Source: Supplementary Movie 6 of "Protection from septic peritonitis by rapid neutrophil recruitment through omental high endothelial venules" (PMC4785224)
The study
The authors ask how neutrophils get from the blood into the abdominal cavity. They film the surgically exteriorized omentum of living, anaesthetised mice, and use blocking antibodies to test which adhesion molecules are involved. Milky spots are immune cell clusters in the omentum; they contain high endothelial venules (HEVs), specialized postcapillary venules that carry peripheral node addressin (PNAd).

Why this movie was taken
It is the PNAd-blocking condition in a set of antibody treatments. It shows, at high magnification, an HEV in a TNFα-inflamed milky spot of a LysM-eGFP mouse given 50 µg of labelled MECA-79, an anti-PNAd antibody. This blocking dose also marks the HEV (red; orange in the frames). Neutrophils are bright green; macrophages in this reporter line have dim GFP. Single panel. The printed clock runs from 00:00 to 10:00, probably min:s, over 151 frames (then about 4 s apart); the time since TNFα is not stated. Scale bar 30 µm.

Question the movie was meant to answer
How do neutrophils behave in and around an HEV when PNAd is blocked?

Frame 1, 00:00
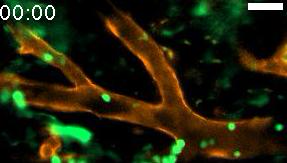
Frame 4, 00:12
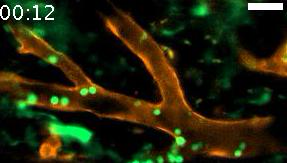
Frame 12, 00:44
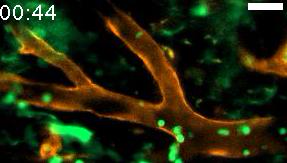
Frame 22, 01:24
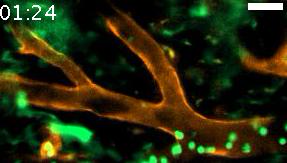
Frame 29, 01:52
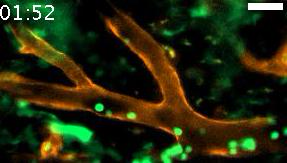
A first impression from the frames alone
Slow crawlers tend to move against the inferred blood flow. Seen: the side-limb cell travels about 35-40 µm away from the trunk. The corner cell works up and across the lower-limb mouth. The dim trunk cell moves diagonally upstream before it turns. Dim lower-limb cells drift 3-5 µm upstream. Rollers in the lower limb, smallest limb and trunk all go the other way. Known: some leukocytes crawl upstream on ICAM-1, depending on whether LFA-1 or Mac-1 dominates. Inference: under PNAd block, the cells that do engage may crawl in an LFA-1-like, upstream-biased mode. The sample is only four or five cells, and flow in the side limb is inferred from vessel shape, not from passing cells.

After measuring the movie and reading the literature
No general upstream crawling by slow neutrophils
A few white blood cells in this vessel do creep against the presumed blood flow, but when all slow-moving tracks in the movie were counted, 14 of 20 went with the flow, so a general upstream habit is not seen.

The claim was that, with PNAd blocked, slow neutrophils in this omental HEV tend to crawl against the blood flow, perhaps because LFA-1 takes over from Mac-1. The decisive test, crawl angle against a plasma tracer with control and anti-integrin antibodies, cannot be run: there is no tracer in this movie and no matching control. What can be done is to count all slow cells.

Two of the cells are really there. After removing a drift of about 2 µm, a dim cell in the side limb crosses the lumen and moves about 24 µm along the limb away from the trunk in 4.4 min. A bright cell climbs across the mouth of the lower limb for 4 min: 20.5 µm across the flow axis, 11.7 µm against it. The other examples are weak. The clean trunk-interior track ends downstream, and of two dim lower-limb cells one goes downstream and one about 3 µm upstream.

The general statement fails. Of 20 slow tracks (at least 30 s, over 2 µm along the axis), 14 went downstream and 6 upstream; three of the six are in the side limb, at least two from the same cell. Downstream led at all nine settings. Synthetic cells in the trunk were recovered in both directions (33/40 and 36/40).

Some measurements limit this. The lead comes from the trunk (9:1), where slow rollers may contribute. Elsewhere the split is 5:5, and above 4 µm it is 2 down to 4 up. At the main setting p is 0.12. I therefore claim only that no upstream tendency is seen, not that cells prefer downstream. In the E-selectin-block movie, 12 cells went with and 10 against the assumed flow, and small shifts in its trunk leaned upstream.

Flow direction is supported by moving cells in the lower limb and trunk. In the side limb it is unmeasured, since no cells are seen passing after the crawler has gone.

The mechanism is untested here and fits poorly with the paper. Mac-1 is unblocked in this movie, Mac-1 blockade stops crawling, and anti-LFA-1 did not reduce recruitment. In vitro, neutrophils crawled upstream when Mac-1 was blocked. In inflamed venules in vivo, they crawl mostly with or across flow and a few against.

The paper counts one crawler under PNAd block (Fig. 2c) without a direction. The apparent upstream habit is best read as selection of a minority, leaving one or two individual crawlers.

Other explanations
1. True upstream bias, LFA-1-driven, under PNAd block: about 4%. For: one side-limb cell (about 24 µm axial), one mostly transverse corner cell, a 2:4 split outside the trunk above 4 µm. Against: 14 of 20 overall downstream; Mac-1 is not blocked, and the review opened describes neutrophils going upstream only with Mac-1 blocked; here Mac-1 blockade removes crawling and arrest and anti-LFA-1 does not reduce recruitment (27 for figures; text).
2. Local low or absent flow in the side limb, for that one cell: about 50%. For: no passing cells after f66. Against: no visible neutrophils does not mean no plasma flow.
3. Side-limb flow runs away from the trunk, so that cell goes with the flow: about 10%. Confluence shape argues against; no tracer.
4. Bias limited to limbs and corners rather than the trunk: about 10%. For: 5:5 outside the trunk versus 9:1 in it. Against: the lower limb alone is 5:2; the upstream excess rests on one side-limb cell.
5. Drift or focus artefact: under 5% for the two large movements; possible for the 3 µm shifts.
6. Identity swaps: present in some loose trunk tracks; not seen in the sampled frames of the corner and side-limb cells.

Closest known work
Nearest, opened at passages: PMC4007766. LysM-EGFP neutrophils crawling in inflamed venules in vivo go predominantly with or perpendicular to flow, few against (87.2% in WT, read as the with-or-perpendicular share). Same: reporter, luminal crawling, a minority against flow. Differs: no PNAd block, not omental HEVs, direction scored against flow. Left as new: nothing general; only one or two individual cells in this vessel type.
PMC10651737 (review, opened at passages): neutrophils move downstream on ICAM-1 unless Mac-1 is blocked; a disagreement between laboratories is noted. Differs: in vitro.
PMC11196655 (opened at passages): omental venule diapedesis; no crawl direction found.
PMC6527389 (not opened, abstract): T cells upstream on ICAM-1.

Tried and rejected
Loose tracker (5 px gate, no brightness matching) swapped between trunk cells; replaced by brightness-matched linking over nine settings. Reading side-limb flow from passing cells: none pass. Movies 2, 3, 4, 8 set aside for long intervals, dense projections or merged streaks. The displacement histogram was used for flow sign only; at large shifts chance pairs dominate in the trunk. A downstream bias was considered and not claimed (p 0.33 to 0.017 depending on setting).

